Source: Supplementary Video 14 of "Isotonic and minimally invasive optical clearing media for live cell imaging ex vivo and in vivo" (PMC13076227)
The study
The authors test SeeDB-Live, a saline containing bovine serum albumin that raises the refractive index of the fluid outside cells and is intended to reduce light scattering in living tissue. They try it on cultured cells, organoids, brain slices and the brains of live mice.

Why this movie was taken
It is part of the tests in the live brain. An anaesthetised 4-month-old Thy1-EYFP-H mouse had the skull and dura opened over the primary somatosensory cortex (S1). The exposed surface was perfused with control saline (ACSF, refractive index 1.34), then with SeeDB-Live/ACSF (1.363). EYFP, shown in grey, labels layer 5 extratelencephalic-projecting (L5ET) neurons; it marks the cells and does not report activity. Single-panel two-photon time-lapse at 590 µm depth. Switching the solution shifts the focus, so several z-planes were taken and the depth was matched afterwards. The printed label names the solution and the clock runs from -400 s to 1900 s; 116 frames, which works out at about 20 s apart. No scale bar is seen in the frames supplied.

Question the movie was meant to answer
Does the fluorescence image of labelled neurons deep in the cortex change when the perfusing solution is switched, and if so, how and when?

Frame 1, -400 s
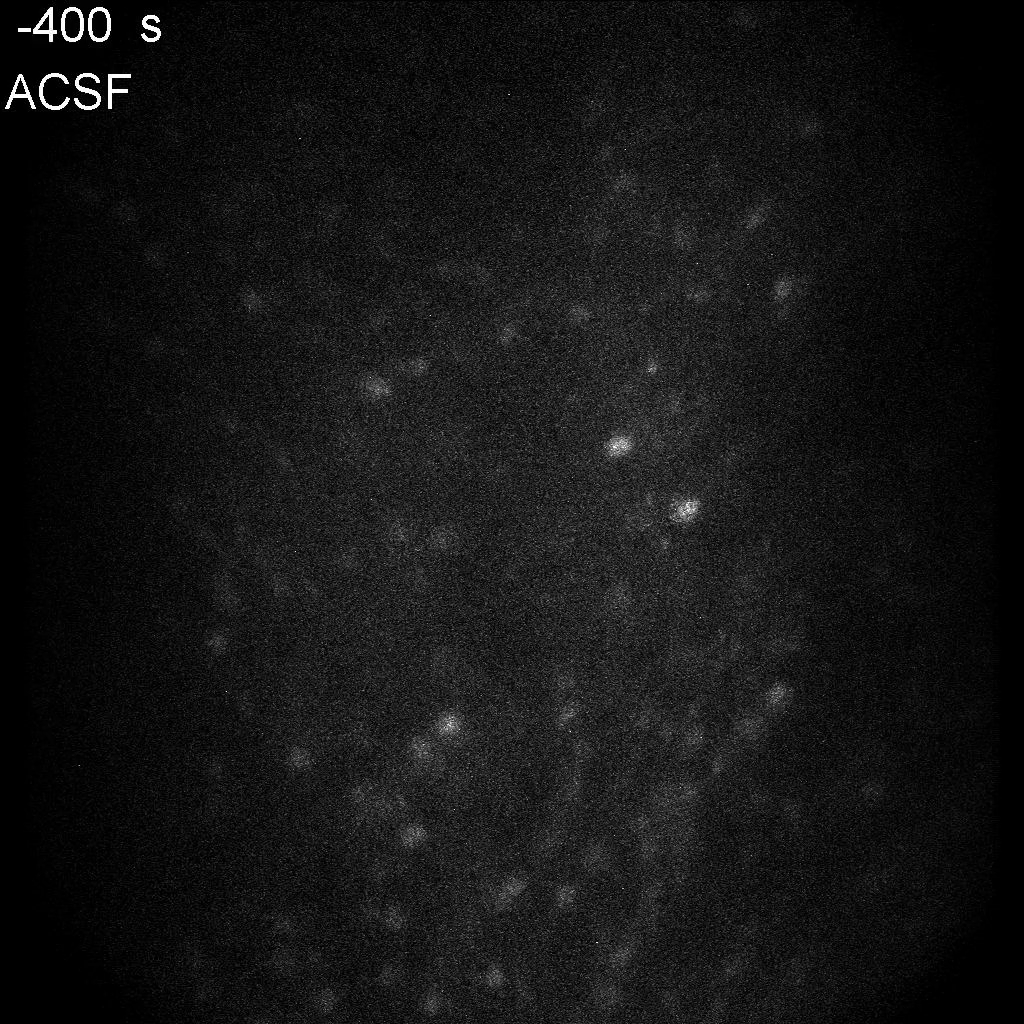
Layer 5 extratelencephalic neurons are the cortex's long-range output cells: their cell bodies sit deep in S1, a thick apical dendrite climbs to the surface layers, and the axon leaves for targets such as brainstem and spinal cord. Thy1-EYFP-H fills a subset of them with cytosolic EYFP, so brightness reflects how much EYFP a cell holds and how well light gets in and out, not firing.

At 590 µm the excitation light must cross layers of membranes, dendrites and cell bodies whose refractive index exceeds that of the watery fluid between them; each mismatch scatters light. The experiment will raise the index of that fluid with albumin, a large protein that adds little osmotic pressure and must presumably spread down from the exposed surface through narrow extracellular gaps, so any effect at this depth should lag the switch.

Now, under ACSF, the tissue is in its normal scattering state. Scattered, rounded spots, probably somata cut in cross-section, barely rise above noise; only a few are bright, and their edges are soft. Fine dendrites are not resolved, apart from faint streaks that may be processes. Dimmer cells could hold less EYFP, lie slightly out of plane, or sit beneath more scattering tissue or vessels; one frame cannot separate these.

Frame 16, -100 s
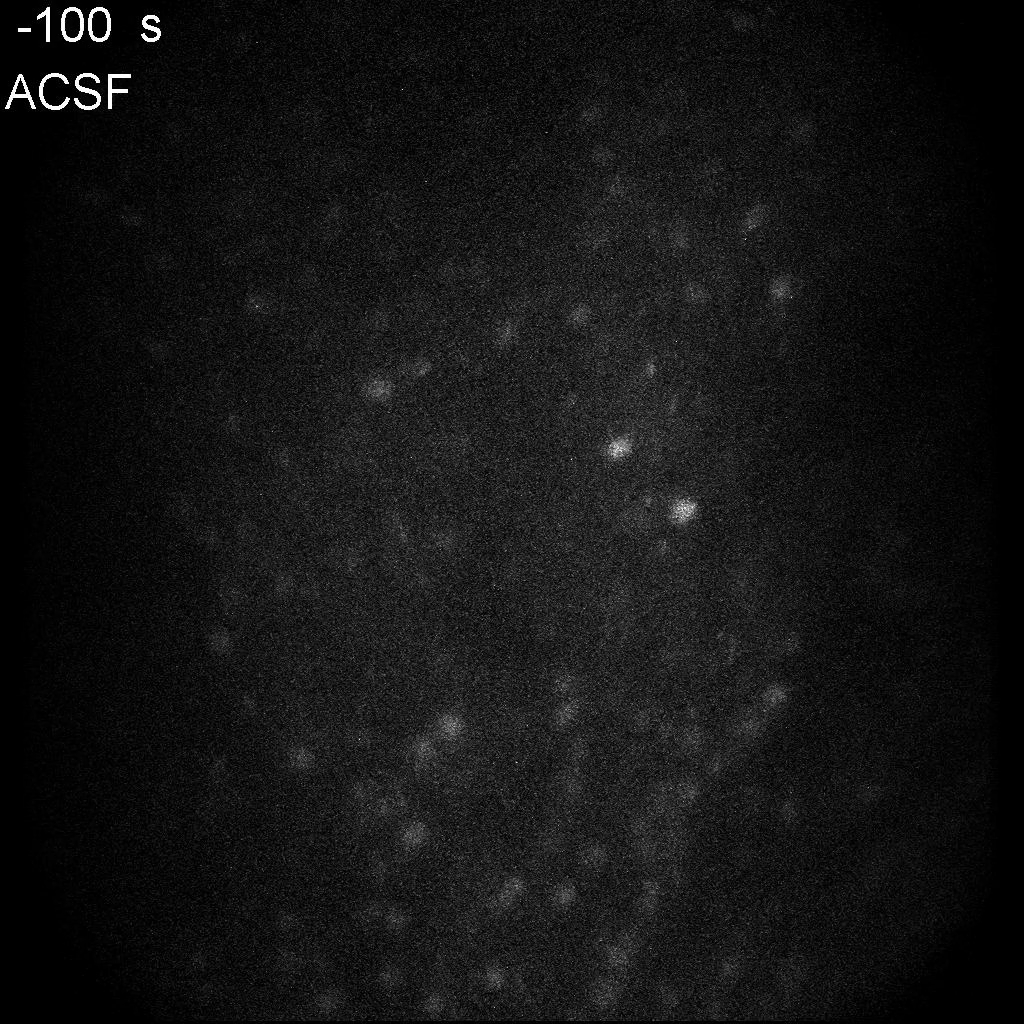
The layer 5 neurons and the tissue above them hold largely steady through five minutes of control perfusion. The same somata stay in the same arrangement, with the two brightest still dominant and most others barely above noise, and the typical cell's contrast does not change. Most differences in individual cells come and go, as expected from few detected photons and slight changes in focal plane as the living brain moves.

One cell is an exception: the upper soma of the lower cluster fades by about a third while its neighbours and the two brightest cells do not. Bleaching or EYFP loss should not single out one cell, so the sampled plane probably drifts slowly off it even before any solution change.

This steadiness shows that ACSF flowing over the opened cortex does not by itself make the deep tissue clearer. It also argues against marked bleaching, lateral swelling or displacement of the cells during the baseline. The dim cells remain dim, which fits lasting differences in EYFP content, depth or overlying tissue, still not separable here.

The faint streaks among the lower cells recur in the same places, so they are real labelled structures, probably obliquely cut dendrites or closely aligned cells, blurred by scattering.

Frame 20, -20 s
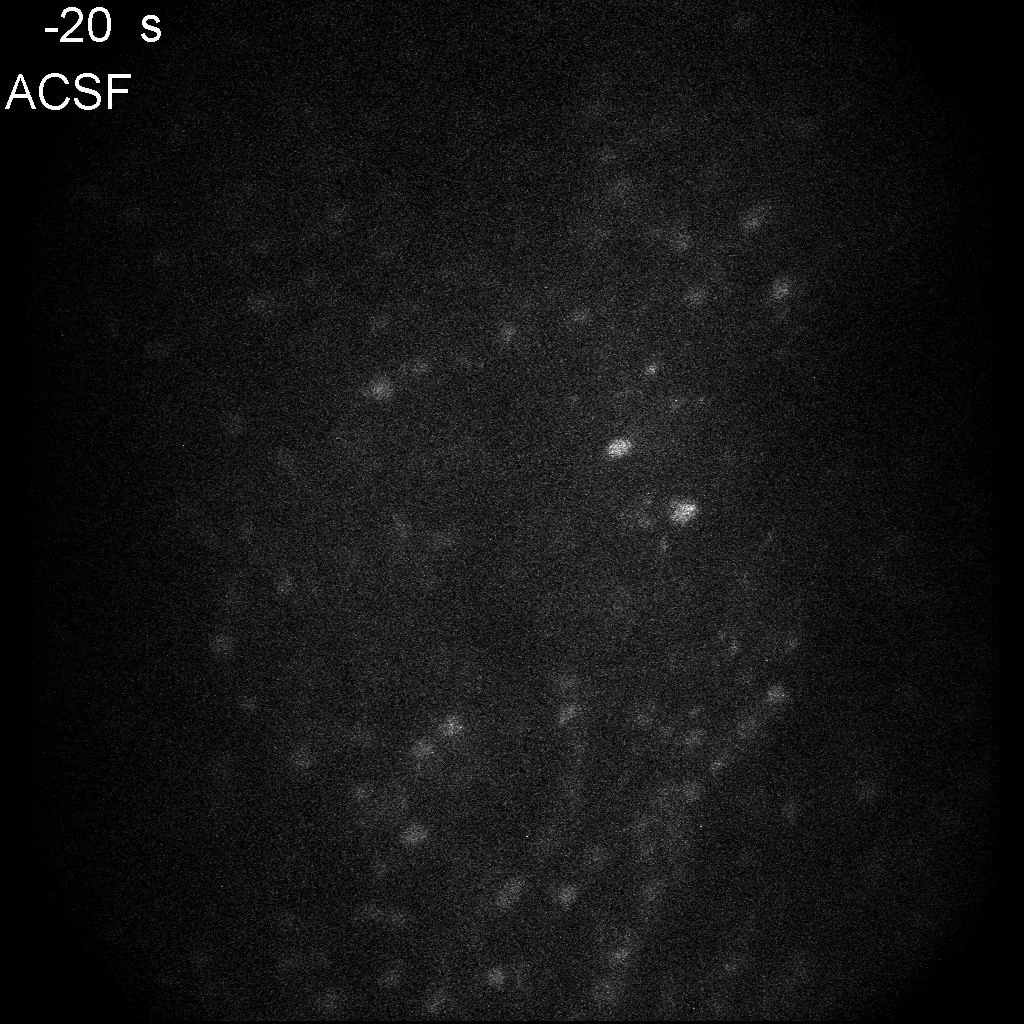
The layer 5 neurons and the cortex above them stay in their control state up to the last moments before the switch, with no directional change over these 80 s. The same two somata dominate and the surrounding cells keep their positions. Their outlines look slightly more compact at -20 s, but they soften and tighten by similar amounts between neighbouring time points, so small shifts in the sampled plane or in photon count explain this better than clearing or cell shrinkage.

The small spots and short streak beside the brighter soma recur, so they are labelled structures, perhaps its own dendrites or those of neighbours. The oblique streak deeper in the group still looks partly beaded, which does not settle whether it is a process or a row of cells.

This stable baseline matters for what follows: albumin-driven index matching should brighten and sharpen many cells together, whereas a focal shift should favour some and dim others.

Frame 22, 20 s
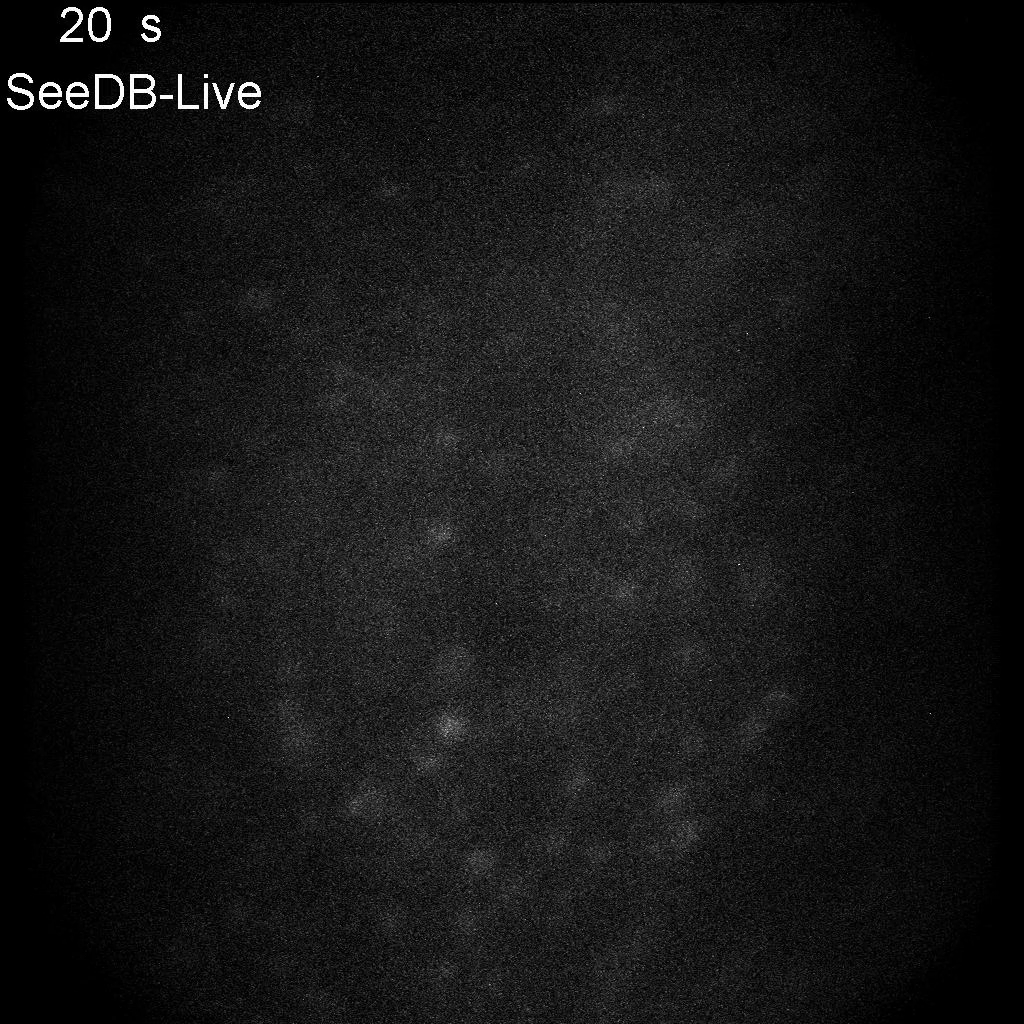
The layer 5 neurons have almost certainly not changed; the light path to them has. As SeeDB-Live arrives, the known somata stay in place at 0 s but dim and smear together. By 20 s the two brightest have disappeared and other soft spots have appeared among the few that seem to persist, such as the cell pair and part of the oblique streak. Somata cannot lose their EYFP or rearrange in 40 s, so the later frame probably samples a partly different plane.

The initial blur probably comes from the two solutions mixing above the cortex, where uneven refractive index distorts the focus, and the altered index then moves the focal depth. Clearing is not visible yet. Albumin diffuses slowly in brain extracellular space in other work, probably only tens of micrometres in this time. The lag predicted earlier therefore applies to clearing, not to this immediate optical disturbance; clearing of the overlying tissue alone could later help these cells.

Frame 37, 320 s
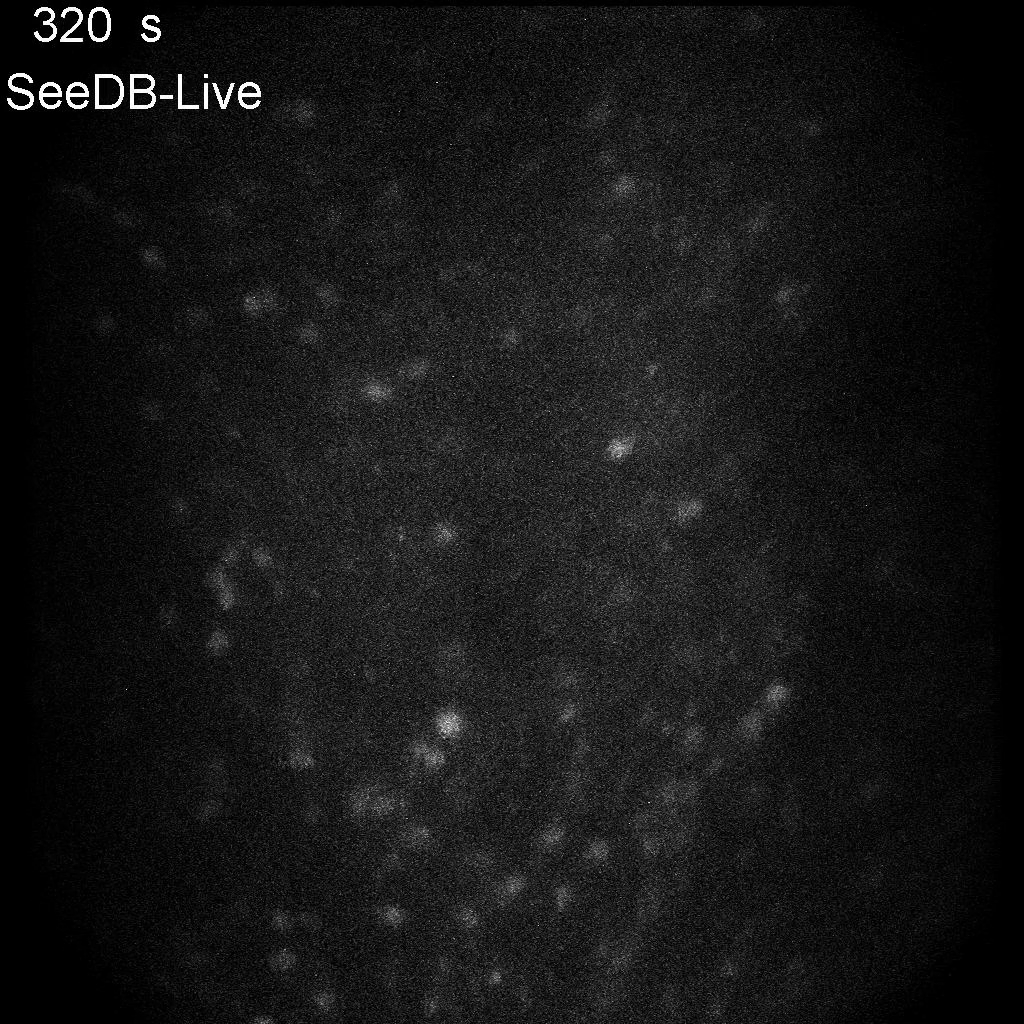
The layer 5 neurons are visible again, but as a group only about as well as under ACSF, so by 320 s the light path has regained what it lost rather than clearly surpassed it. The typical cell's contrast was about 40% of control at 20 s, reaches two-thirds by 80 s, as expected once the mixing solutions become uniform, then climbs steadily and regains the control level at about 240 s. Focus and aberration probably account for much of this recovery; new EYFP does not.

At 320 s the diffuse glow is no darker than before and the cells are split. The upper soma of the lower cluster is about twice as bright as just before the switch, and several left-cluster somata stand out two to four times more strongly. The two cells that dominated under ACSF are still dimmer than they were, one at about half. Such a mixture fits a sampled plane that still differs from the control plane, with clearing perhaps adding to it unevenly.

With the diffusion coefficient reported for albumins in rat cortex, about 16 µm²/s (cited in PMC5578736), the protein's typical spread in 300 s is roughly 100 µm, where it would be near a third of its surface concentration. Partial index matching in the superficial cortex could therefore help these cells before albumin reaches them. Sharpening of these same cells beyond the control level would be stronger evidence.

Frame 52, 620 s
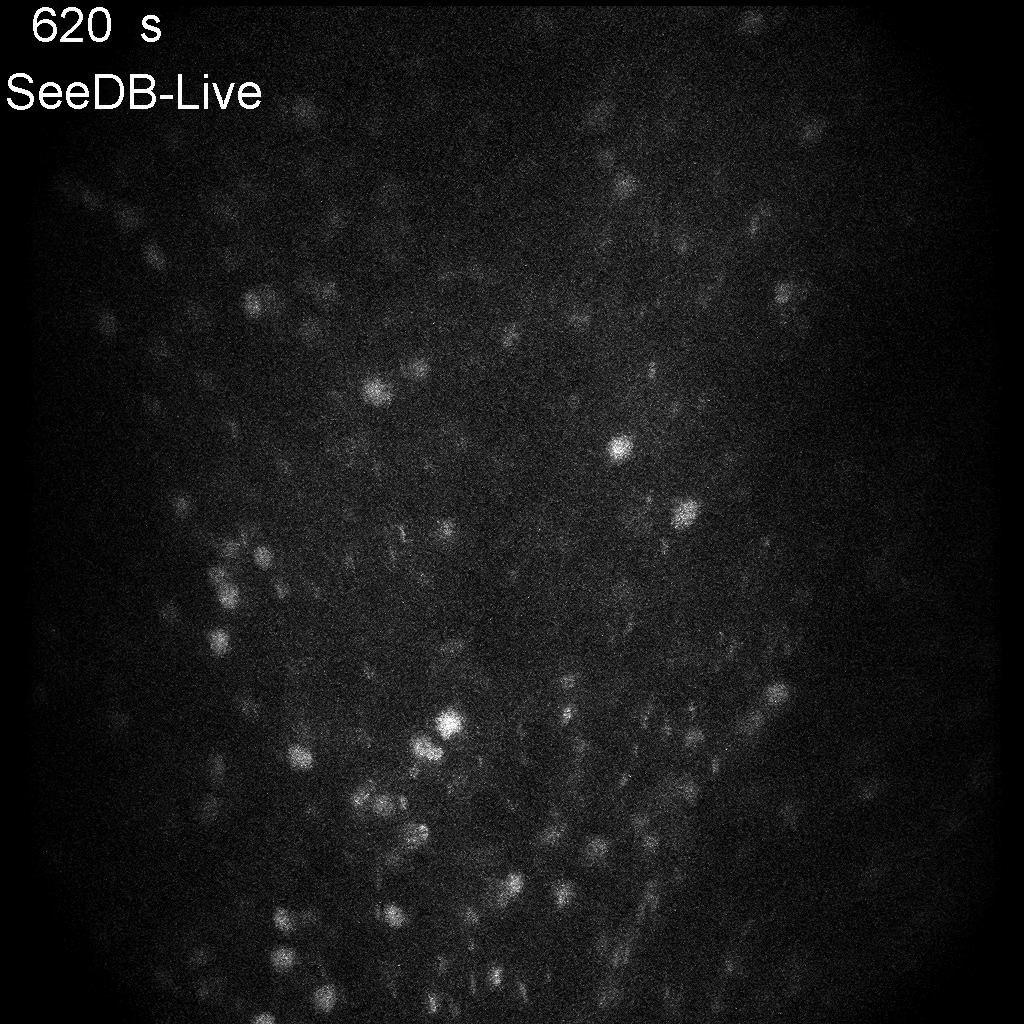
The light path to the layer 5 neurons improves past the control state, so the same cells now appear brighter and better separated; this is the continued sharpening that the 320 s note asked for. The largest single change is a jump between 340 and 360 s, when nearly every measured cell gains together, typically by about 30%, while the diffuse glow rises only a few percent. Albumin would advance only a few micrometres in 20 s, so this step more likely reflects a better focus, from reduced aberration or a reset depth, than clearing. A simple rise in laser power should have lifted the glow equally. A slower rise follows, adding about another quarter by 620 s, and fits gradual index matching better. The typical cell now has about twice its control contrast.

The brightest somata become compact, the small bodies beside one of them separate into a touching pair, and an elongated patch among the cells to its left resolves into individual somata. Short, similarly oriented streaks also emerge between the cells, probably segments of tilted dendrites too thin to stand out through heavier scattering. Less scattering and a tighter focus would both help, because two-photon excitation rises with the square of intensity.

By the earlier diffusion estimate, albumin has spread only about 140 µm, so clearing probably still lies mainly in the superficial cortex. Some cells dim or soften, including the oblique pair on the right, so residual focal shift still contributes.

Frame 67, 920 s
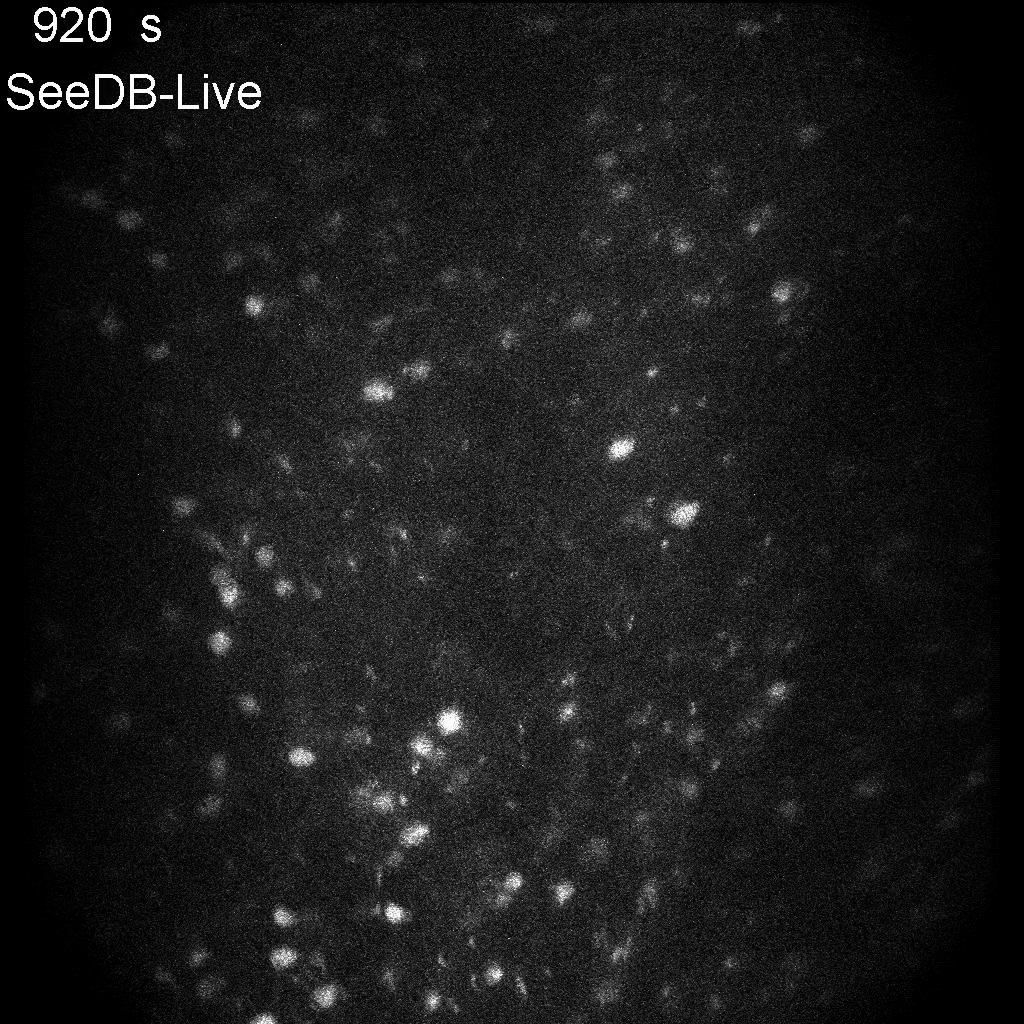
The optical path to the layer 5 neurons continues to improve: the same somata in the same arrangement gain roughly another half in contrast between 620 and 920 s, and many weakly labelled cells toward the edges of the group rise above noise. About nine in ten measured cells take part. The rise is spread over the whole interval, with small shared steps near 680 and 800 s. A thin, bent process below one soma, barely traceable at 620 s, stays visible from 680 s, probably a dendrite now bright enough to detect.

Brightening of so many cells together fits reduced scattering or aberration better than a focal shift alone, and new EYFP could not appear so uniformly within minutes. Scaling the earlier diffusion estimate gives roughly 175 µm of albumin spread, still well above these cells.

Focus still matters. At 680 s one member of the touching pair sinks toward background while the soma just below it nearly doubles in a single 20 s step, so the sampled plane moved between cells lying at slightly different depths. Some somata look stretched sideways at 920 s, but a similar mild stretch recurs at other times, including under ACSF, so it does not report altered cell shape.

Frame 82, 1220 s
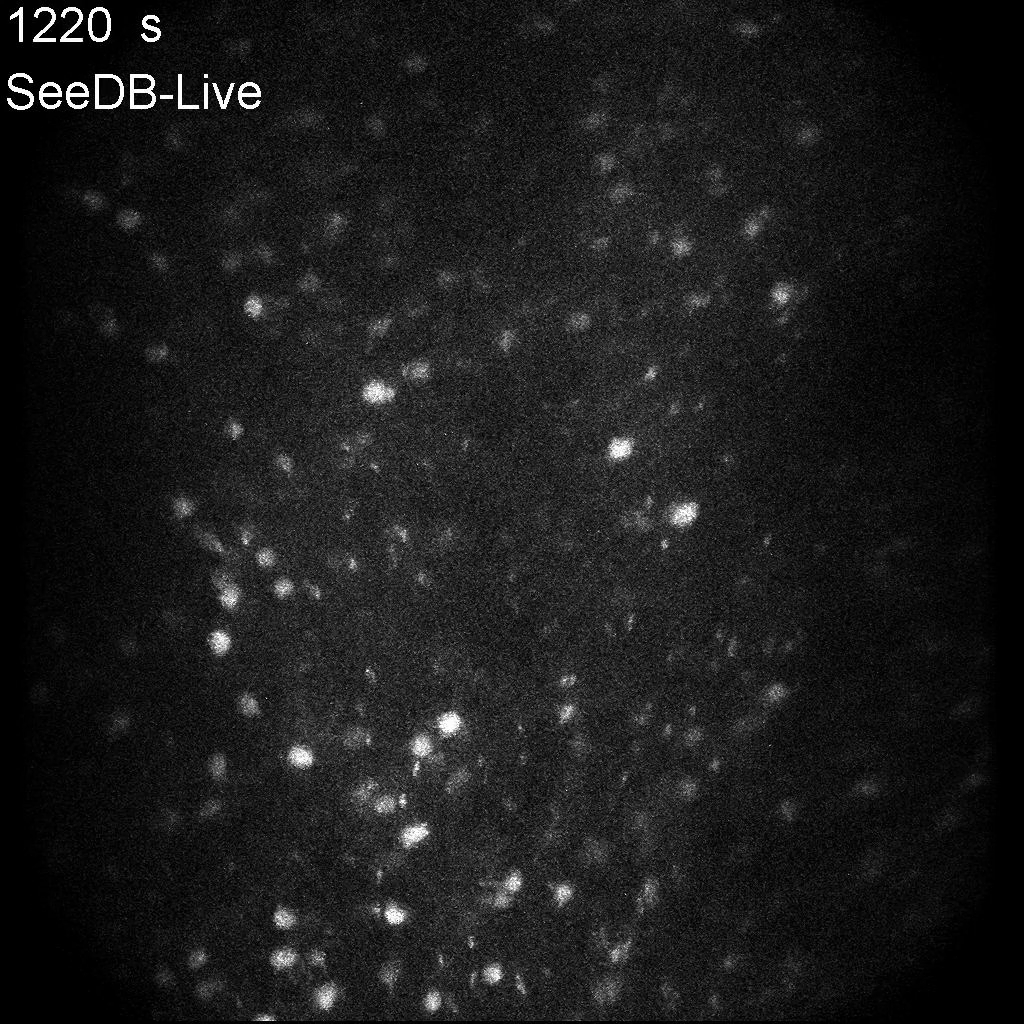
The layer 5 neurons keep the visibility they had gained and add to it more slowly: contrast rises by roughly another tenth from 920 to 1220 s, in about three-quarters of the cells, against about half in the previous five minutes. The same bright somata and short dendrite-like streaks persist. The centres of the brightest somata have begun to reach the top of the display range, which hides part of any further gain in those cells. Albumin spread grows roughly with the square root of time, so the earlier estimate rises only to about 200 µm. Slower deepening of the cleared layer could explain the slowing, though changes in focus contribute.

Three reversals are not biology. The lost member of the touching pair returns at 940 and 980 s, then vanishes again by 1040 s. Around 1080 s several somata blur and break up, and at 1160 s two of the brightest dim while neighbours stay bright; both recover by 1220 s. Such selective, reversible loss fits brain motion or imperfect depth matching, not EYFP loss. The cells' stable lateral arrangement argues against gross swelling across the field, but says nothing about firing, and swelling along the depth axis could be hidden by the depth matching.

